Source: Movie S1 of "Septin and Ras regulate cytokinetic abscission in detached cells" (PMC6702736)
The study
The authors study the late steps of cell division in human BJ fibroblasts (hTERT-immortalized, non-transformed), in BJ cells expressing SV40 large T antigen (BJ-LT), and in BJ-LT cells that also carry an oncogenic HRas mutant. Mitotic cells are collected by shake-off, then cultured either attached to fibronectin or in suspension, to test how cytokinesis depends on adhesion.

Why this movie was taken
It shows BJ-LT cells in the adherent condition, on a fibronectin-coated surface, used to time cytokinesis for comparison with other cell lines and with suspension culture. No drug treatment is mentioned. Single panel, transmitted-light time-lapse (phase contrast according to the methods), with no fluorescent marker. A red arrow in the first frame marks a cell in cytokinesis. The printed clock runs from 0 to about 4 h 05 min over 49 frames, so about 5 min per frame if evenly spaced. Scale bar 20 µm.

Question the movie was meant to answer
What happens to the marked BJ-LT cell over time while it is on fibronectin, and when?

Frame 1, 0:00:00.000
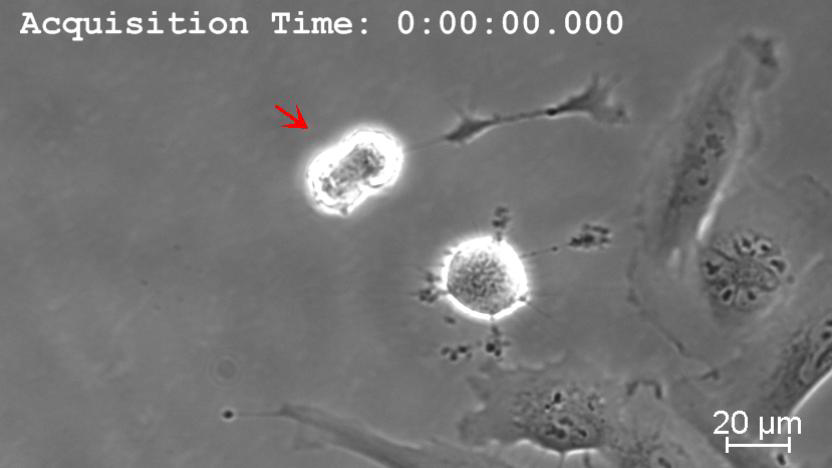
The marked BJ-LT fibroblast is in early cytokinesis, with the contractile ring beginning to pinch it in two. Its body is elongated and waisted, but the future daughters still share a broad band of cytoplasm, and the strong phase halo shows that both halves remain tall and rounded.

In animal cells generally, the anaphase spindle activates RhoA at the equator, and actin and myosin II then constrict the cortex around the midzone. Furrowing leaves a thin intercellular bridge centred on the midbody, which ESCRT-III eventually cuts. On a substrate, integrins binding fibronectin let the daughters respread and pull on the bridge; traction has been reported both to promote and to delay the cut (PMC5823655). Adhesion also acts by signalling: in BJ fibroblasts, integrin signals through FAK and Src control ESCRT recruitment to the midbody (PMC5058720). The experiment asks how far completing division depends on that adhesion; here it is available. Large T disables p53 and Rb, so a failed division might not trigger arrest.

The nearby spherical cell is probably in mitosis too, although no metaphase plate is resolved. Thin retraction fibres still tether it to dark patches of membrane left on the substrate, so rounding has not erased its attachments. A fine strand likewise links the marked cell to a slender, spread process whose origin is unclear. The flat neighbours, with visible nucleoli, are interphase cells and confirm that this surface supports spreading.

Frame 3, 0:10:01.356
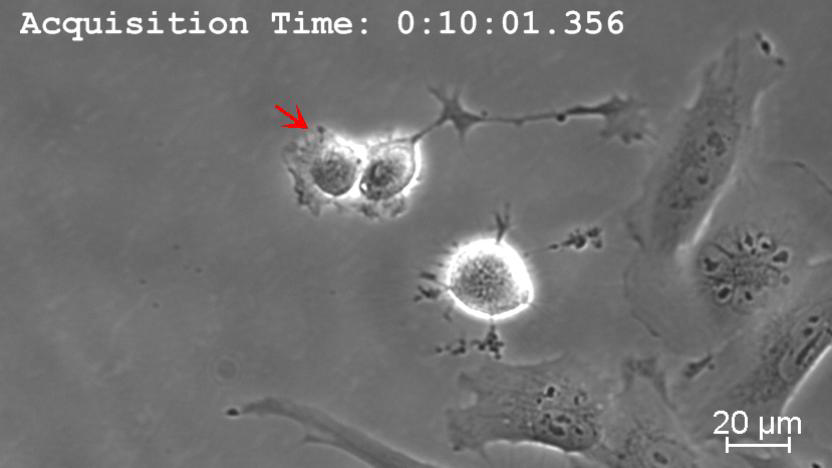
The marked cell has finished furrowing and its daughters are already respreading. By 5 minutes the ring has pinched the waist to a narrow junction between two still-rounded lobes. By 10 minutes two distinct cell bodies lie side by side, much of their halo is gone, and thin ruffled lamellae reach onto the fibronectin, widest on the outer side of the daughter farther from the tether. The cortex is probably switching from mitotic, RhoA-driven tension to Rac- and Arp2/3-driven protrusion as Cdk1 activity falls, with new integrin adhesions holding the advancing edges. Separation of the cell bodies is not abscission: the bridge itself is lost in the bright gap between them, but a small dark granule in that gap could be the midbody, so the bridge probably persists.

The strand to the slender process has thickened, and the process's near end has fanned out. It is therefore probably a retained extension of the mother, inherited by this daughter and refilling with cytoplasm.

The neighbouring cell stays round, with no furrow, though its tethers are being remodelled.

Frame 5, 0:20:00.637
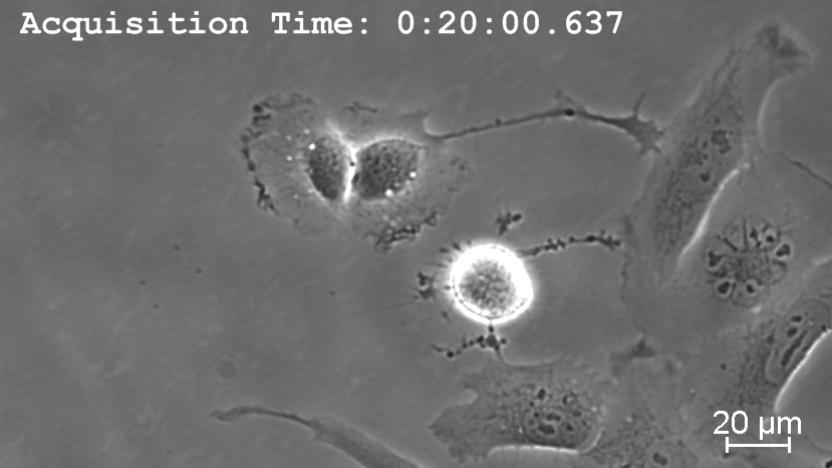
Both daughters are now spreading quickly, each mainly away from its sister, while their thick cell bodies stay pressed together at the division plane. The outer daughter's edge has advanced roughly 12 µm in ten minutes, and its dark, folded margin marks active ruffling. This fits branched actin pushing the membrane outward while new integrin adhesions to fibronectin hold the gain. Phase-bright vesicles now near both cell bodies are probably macropinosomes closed from ruffles.

The remaining halo is concentrated between the sisters, where their facing sides are still steep. A small dark granule there could be the midbody, but no bridge is resolved, so abscission cannot be judged.

The tethered daughter first drew out into a cone along its process, then its lamella took in the process's near fan. That continuity strengthens the case for an inherited extension.

The neighbouring cell remains round without a furrow. It has lost visible contact with one membrane patch, while a beaded tether to another has become prominent.

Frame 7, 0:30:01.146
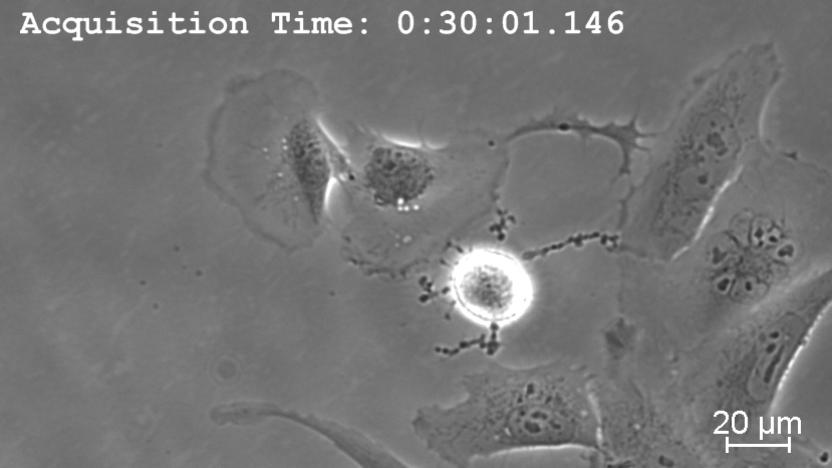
The sisters are now pulling their cell bodies apart while a narrow connection between them apparently holds. Their centres have moved from about 18 to 28 µm apart. The outer daughter's facing side was first pinched to a point and then drawn into a tapered stalk reaching toward its sister. The dark granule has stayed at that junction throughout and now sits at the stalk's tip, which strengthens its identification as the midbody. The tapering suggests a bridge under tension, with each lamella's traction on fibronectin pulling against it. Its continuity into the sister is unresolved, so abscission remains unproven.

The outer edge has gained another 11 µm or so, now smooth rather than folded, probably because more of the protrusion is adhering instead of lifting into ruffles. The tethered daughter's lamella has advanced along its process and taken in the near part, further supporting inheritance. Both cell bodies have flattened, but no nucleoli are clear yet.

The neighbouring cell is still round and unfurrowed.

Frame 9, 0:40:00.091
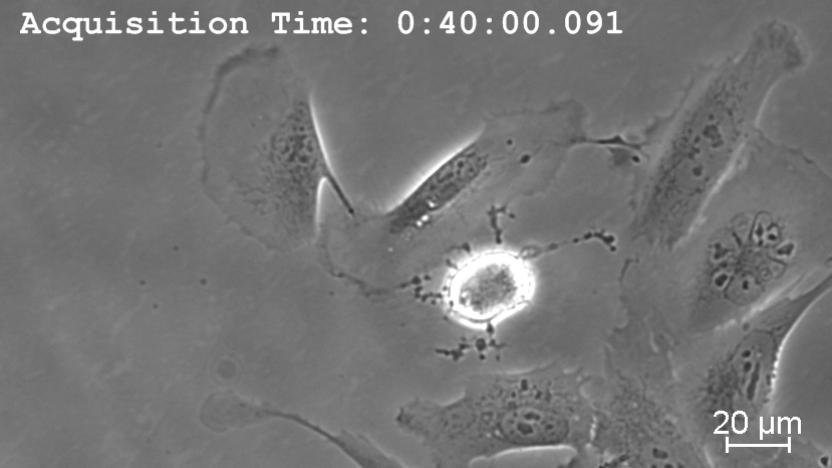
The daughters are migrating apart faster, and the intercellular bridge is apparently being drawn out between them. Their cell bodies have gone from about 28 to 47 µm apart, while the outer daughter's stalk has narrowed into a straight, dark strand about 15 µm long. The probable midbody still sits at its tip, now at the thin edge of the sister's lamella, having shifted as that sister moved. A straight strand suggests tension, but its continuation beneath or within the lamella is unresolved, so abscission still cannot be called.

The tethered daughter has lengthened along its process axis and its lamella has advanced roughly 25 µm, absorbing much of the process. The outer daughter now gains ground mainly at one end, so spreading is giving way to directional protrusion. Nucleolus-like dark bodies are appearing in the tethered daughter, consistent with nuclear reassembly.

The neighbouring round cell has become slightly oval, with a small bleb-like bulge. This could be early anaphase elongation, but no furrow is visible.

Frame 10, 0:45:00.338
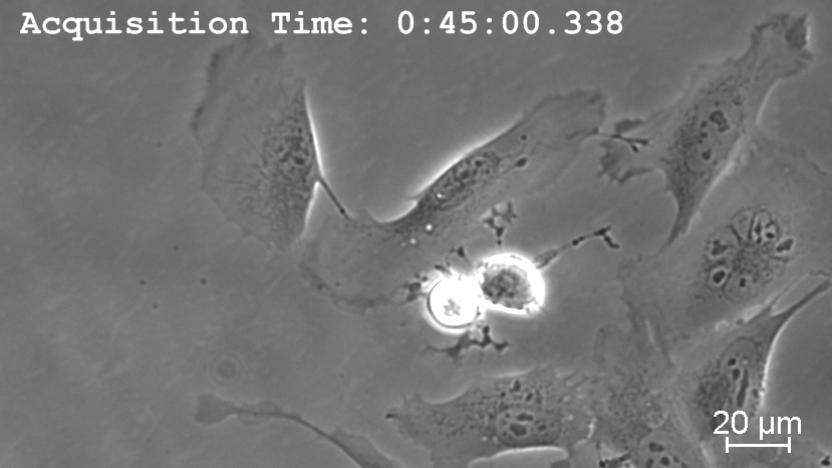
The neighbouring round cell has now entered cytokinesis. Within five minutes its single oval body has become two lobes joined at a tight waist across its long axis, so the elongation at 40 minutes was probably anaphase and the cell was indeed mitotic. Ring constriction this fast matches the marked cell's. One lobe is a bright sphere and the other broader and darker, probably because they differ in height or rounding; unequal division cannot be judged. Remnants of the retraction fibres and membrane patches persist around them.

The marked cell's daughters remain apparently bridged. Their cell bodies have separated further, to roughly 55 µm, yet the strand is still about 15 µm long, with the probable midbody at its tip. The tethered daughter's body is therefore moving forward while its rear lamella stays spread beneath that end. A faint continuation past the granule hints that the bridge enters this lamella, so there is no evidence of abscission yet. Its nuclear outline and nucleoli are clearer, consistent with advancing nuclear reassembly.

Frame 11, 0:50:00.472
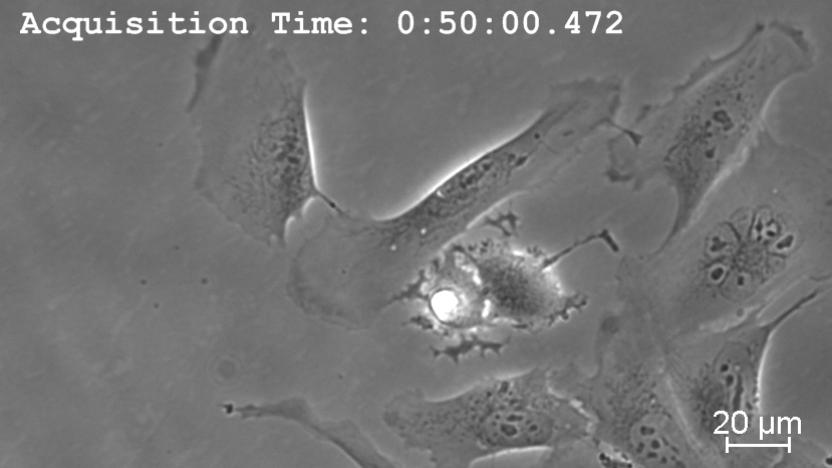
The neighbouring pair has moved from furrowing to respreading within five minutes, about as quickly as the marked cell did. The darker daughter has flattened most, extending ruffled lamellae toward the old retraction-fibre patches, which probably offer retained adhesion sites. Its sister has also spread a thin skirt but keeps a bright dome, either an unflattened part of the body or a large bleb. This supports a height difference between the lobes rather than proving unequal division. Bright gaps now separate the steep facing sides, with a darker contact between them that could hide the bridge.

The marked daughters' bodies are now about 60 µm apart, yet their strand persists, slightly shorter at about 12 µm. The probable midbody now lies along it rather than at its tip, with a thin continuation reaching the sister's lamella. This strengthens the case for an uncut bridge. The tethered daughter's rear lamella is still spreading on the bridge side, probably keeping the strand from lengthening as its body moves away.

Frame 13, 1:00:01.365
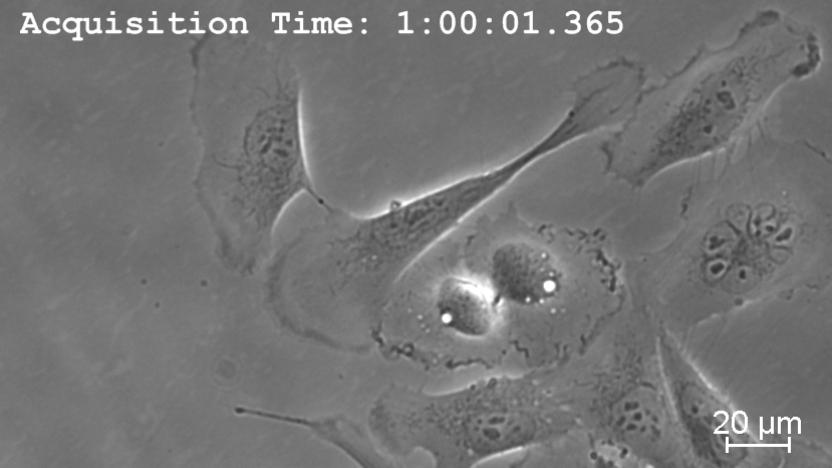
The marked daughters remain apparently bridged, but the tethered daughter has reversed. Its nucleus has moved back toward its sister, bringing the bodies from about 60 to 48 µm apart, while its lamella on the bridge side keeps advancing and its process side thins to a stalk behind the terminal fan. The forward movement noted earlier was therefore transient. Probably the broader, better-anchored lamella is winning the traction contest as myosin II contracts the rest. The strand is still 10-12 µm long, with the probable midbody along it and a thin continuation into the sister's lamella, so abscission is not yet evident.

The neighbouring daughters have flattened into broad, ruffle-edged lamellae that overran most of the retraction-fibre patches. The bright dome shrank within five minutes, and the two bodies now look similar in size, which argues against strongly unequal division. Scattered vesicles have given way to fewer, larger ones near the bodies, suggesting inward transport and fusion of macropinosomes. A dark connection between the bodies is probably their midbody.

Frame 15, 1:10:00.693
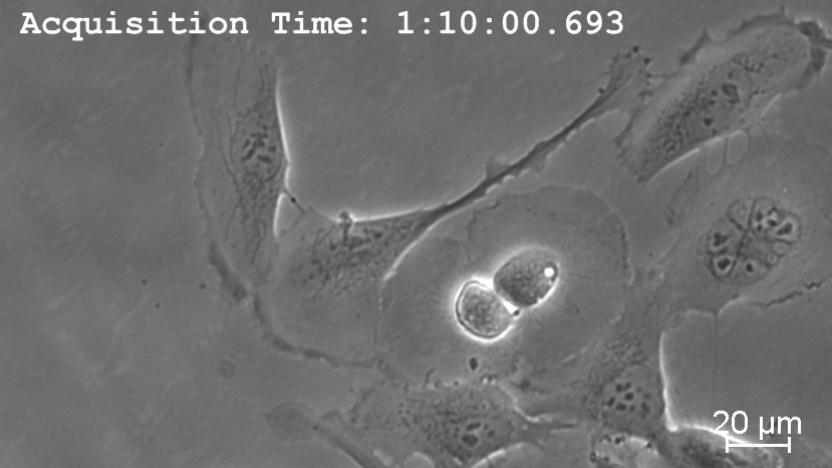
The tethered daughter keeps moving back toward its sister, and the probable bridge persists. The nuclei have closed from about 48 to 42 µm apart, and the straight strand has shortened to roughly 10 µm. The probable midbody still sits along it, between the outer daughter's edge and the tethered daughter's lamella. The bridge is therefore probably slackening rather than being pulled to breaking. No gap or recoil marks abscission.

The tethered daughter's inherited process is becoming a retracting tail. It first thinned, then grew short spikes and scallops while its terminal fan shrank, as expected if myosin II pulls the tail in against a few remaining adhesions. Its opposite lamella keeps spreading, confirming the reversed polarity.

The neighbouring daughters have passed from ruffling to smooth spreading: most dark folds have gone as the lamellae widened and met the tethered daughter's edge, probably through firmer adhesion and contact inhibition. Their bodies remain tall, sharply haloed domes, so flattening lags behind lamellar spreading. One large vesicle has vanished and another shrunk, perhaps macropinosomes being processed. A dark granule between them is probably their midbody.

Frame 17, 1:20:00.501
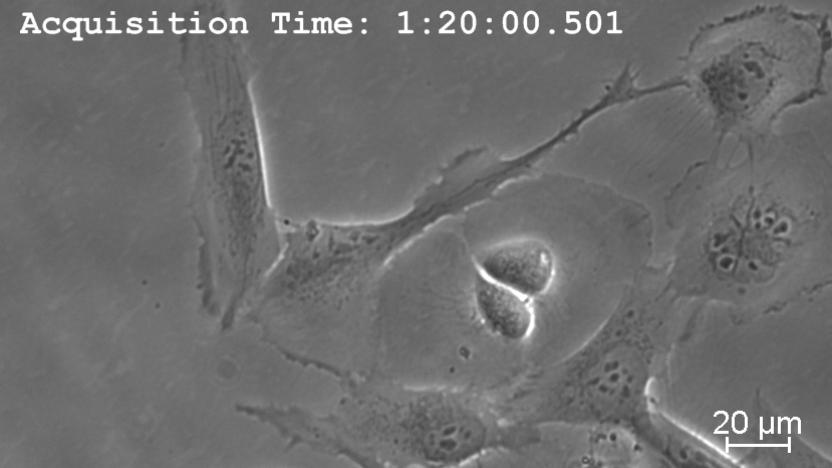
The marked sisters have come into contact without visibly separating their bridge. The outer daughter is becoming long and narrow, with a tapered end beside its sister, while the tethered daughter's lamella has reached it. The strand has shortened to a few micrometres at their shared corner, but the probable midbody is still there. Their nuclei remain about 42 µm apart, so their edges, rather than their bodies, have closed the gap. A slack bridge carries little pulling force, and contact may hide a cut, so abscission remains uncalled.

The tethered daughter's process is not simply a retracting tail, as I suggested. Its shaft has thickened and grown a ruffled side lamella, probably from local Rac activity, while its tip remains joined by a thin strand to a neighbour that has pulled in its edge and left retraction fibres.

In the second pair, the bodies have lost much of their halo and pressed together, so flattening is catching up with lamellar spreading. Their midbody is no longer distinguishable.

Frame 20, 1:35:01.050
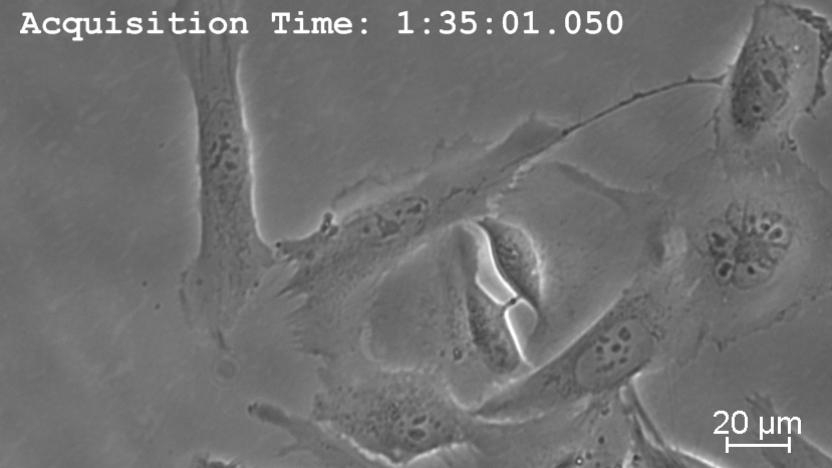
The tethered daughter has reversed again and is moving away from its sister. Its nucleus, now clearly outlined, shifted mainly between 1:25 and 1:30, taking the marked nuclei from about 40 to 60 µm apart. Its process side is broadening into a sheet while the opposite margin draws back into short spikes, probably because Rac-driven protrusion and myosin-driven retraction have exchanged ends. The sisters now meet only at a narrow corner, and the probable midbody has stayed there throughout as a single dark granule. The bridge is therefore probably intact but slack, though its short arms can't be told from the touching edges, so abscission remains uncalled. A separate clump of granules on the tethered daughter's free edge, about 17 µm from the midbody, travels with that cell's body and is probably vesicles or debris.

The process tip has thinned to a long beaded thread as the neighbour it contacts pulled farther away.

The second pair's facing edges have drawn apart, opening gaps on both sides of a short dark bridge. Its central position makes the midbody identification convincing: close apposition had hidden it. Both bodies are flattening and lengthening beside the gaps, with no visible break in the bridge.

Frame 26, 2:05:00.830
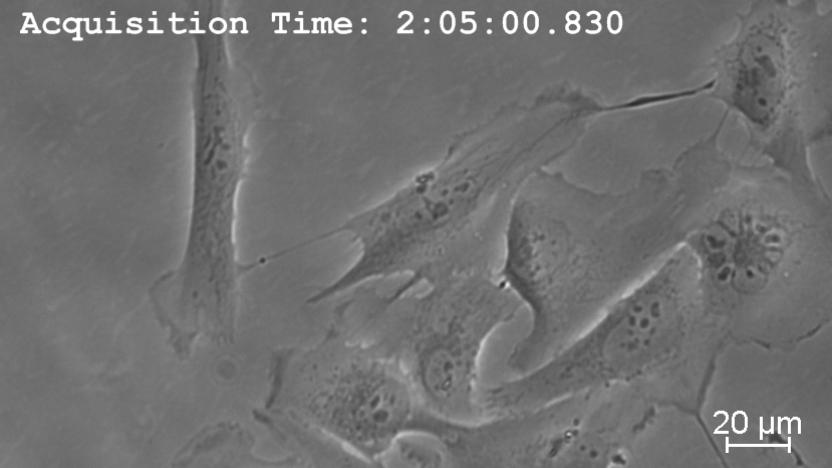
The tethered daughter is now migrating persistently away, drawing the marked pair's bridge into a long, thin thread. The nuclei have separated from about 60 to 75 µm. A stalk carrying the probable midbody was drawn out of the shared corner by 1:40, and it thinned steadily to roughly 35 µm, with the midbody staying near the outer daughter. The midbody was there before the stalk formed, so the thread is much better explained as the re-stretched bridge than as a new retraction fibre, and abscission is probably still incomplete at 2:05.

Protrusion toward the neighbour apparently drives this: a swelling advanced along the contact thread, then merged into a broad lamella, while the rear hollowed into pointed tails, as expected where myosin II pulls against remaining adhesions.

In the second pair, one daughter's nucleus moved away, roughly doubling the spacing to 50 µm, and its nucleoli cleared. Its lamella closed around the bridge, leaving the probable midbody against its sister's edge and hiding any cut.

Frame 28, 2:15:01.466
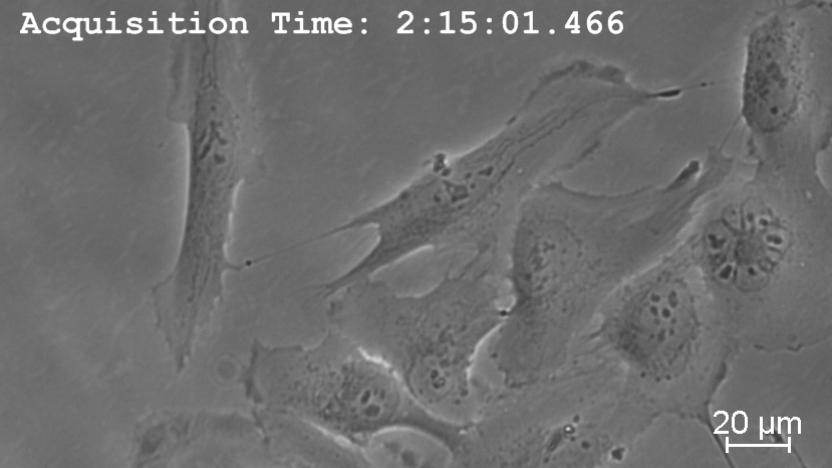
The marked daughters keep migrating apart with no visible cut. Their nuclei are now nearly 80 µm apart, and the thread has stretched to about 40 µm. The bead shifted about 5 µm with the outer daughter's retreating edge, which fits a midbody on a bridge better than a retraction fibre fixed to fibronectin. The thread is fainter, however, so a cut too fine to resolve remains possible.

The tethered daughter's link to its neighbour is failing but not gone: the thick contact strand began parting by 2:10, then shortened to a dark stub with only a fine beaded thread carrying on toward the neighbour. Its lamella still advanced as the strand thinned, so fibronectin traction probably supplies most of the forward pull.

In the second pair, an adjacent elongated cell retracted its tail, and one daughter's lamella spread into the vacated space. That daughter's steep edge softened and its nuclear outline cleared as it flattened. The probable midbody shifted about 9 µm along the sisters' junction, with no resolvable cut. A transient fold at its far margin is probably a ruffle.

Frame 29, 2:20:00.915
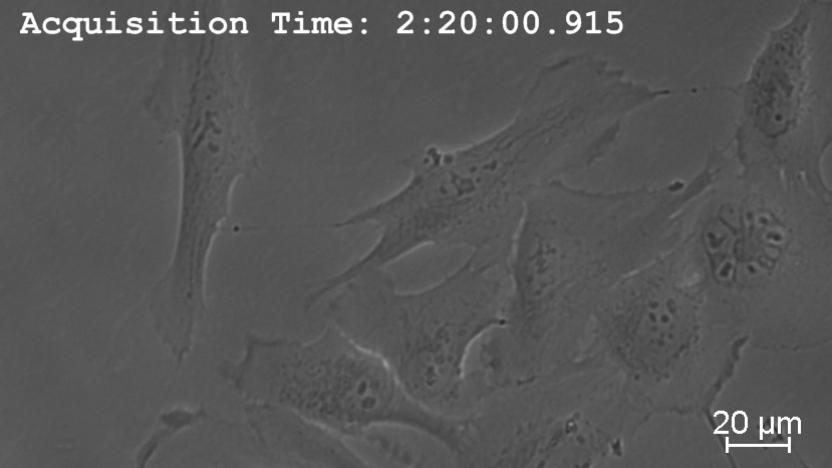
The bridge between the marked daughters has swung as a single taut line, which makes it hard to explain as a retraction fibre stuck to fibronectin. Its end at the tethered daughter's rear tail barely moved, while the probable midbody shifted about 12 µm along the outer daughter's margin. That daughter's small pulled-out cone has flattened into its edge, probably because a local adhesion released and tension pulled the thread onto a shorter path. The thread is still about 36 µm long and straight, with no free end or recoil, so both ends apparently hold. The short arm beside the midbody is very faint in this lower-contrast frame, and a cut there can't be excluded.

The nuclei remain nearly 80 µm apart, so migration has paused. The tethered daughter's front is still joined to its neighbour by the fine beaded thread, although the dark stub has thinned away.

In the second pair, the probable midbody remains between the sisters' edges, with no visible cut.

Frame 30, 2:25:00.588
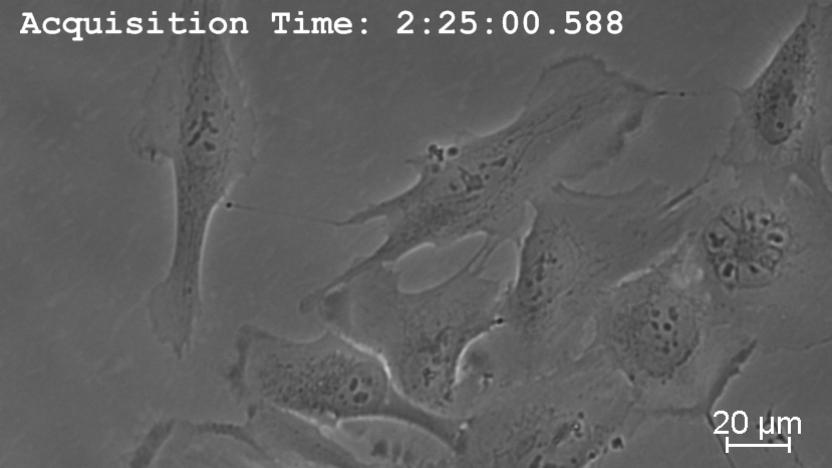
The marked daughters still appear bridged, and the thread keeps pivoting about its nearly fixed end on the tethered daughter's tail. The probable midbody has moved another 7 µm along the outer daughter's margin, toward its nucleus, and now sits almost against a small pointed cone there. That cone suggests the short arm still pulls on the cortex, lowering the likelihood of a cut at that faint arm. Repeated sliding fits adhesion turnover as the outer daughter narrows below the attachment and extends a ruffled lamella around its nuclear end. The straight thread, about 34 µm long, shows no free end or recoil. The nuclei are slightly farther apart, near 85 µm, so the pause was brief.

In the second pair, the lower daughter's lamella has pulled back beside its sister. A new gap has opened, leaving thin strands reaching the tethered daughter, probably residual adhesions under myosin-driven tension. Their probable midbody remains at the narrow remaining contact between the sisters; no cut is resolved.

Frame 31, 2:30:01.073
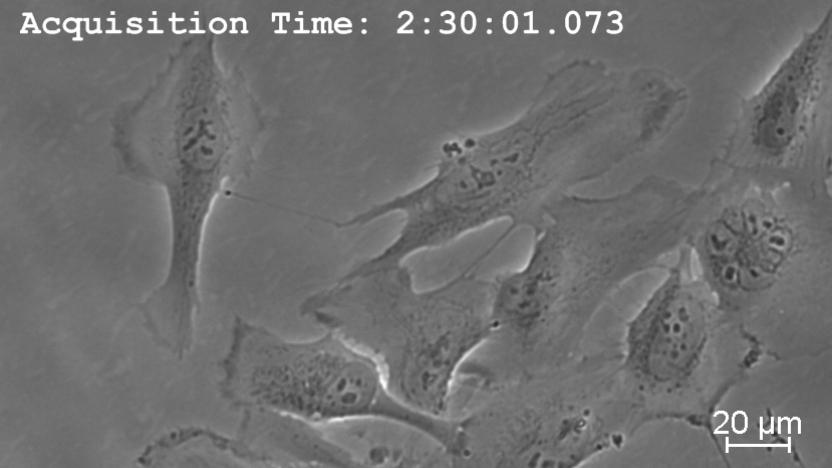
The outer daughter is expanding the lamella around its nucleus by roughly 8 µm on the far side, while the body below stays narrow. The probable midbody has shifted another 4 µm along this daughter's margin and now sits at the junction between the two regions, against a small cone. The bridge still runs straight, about 36 µm, to the nearly fixed tip of the tethered daughter's tail, with no recoil or free end. It is therefore probably uncut, though its short arm remains unresolved.

The tethered daughter's front has now apparently released its neighbour: the beaded thread is gone, and the pointed corner has become a rounded, ruffled lamella. Its nucleus advanced about 5 µm, widening the nuclear spacing to about 90 µm, as the hollow between its rear tails deepened. This supports fibronectin traction, rather than the contact, as the driver.

In the second pair, the upper daughter's nucleus moved back toward the bridge by roughly 9 µm. Their probable midbody stays at the sisters' junction, while the lower daughter's strands to the tethered daughter have thinned to one fine thread.

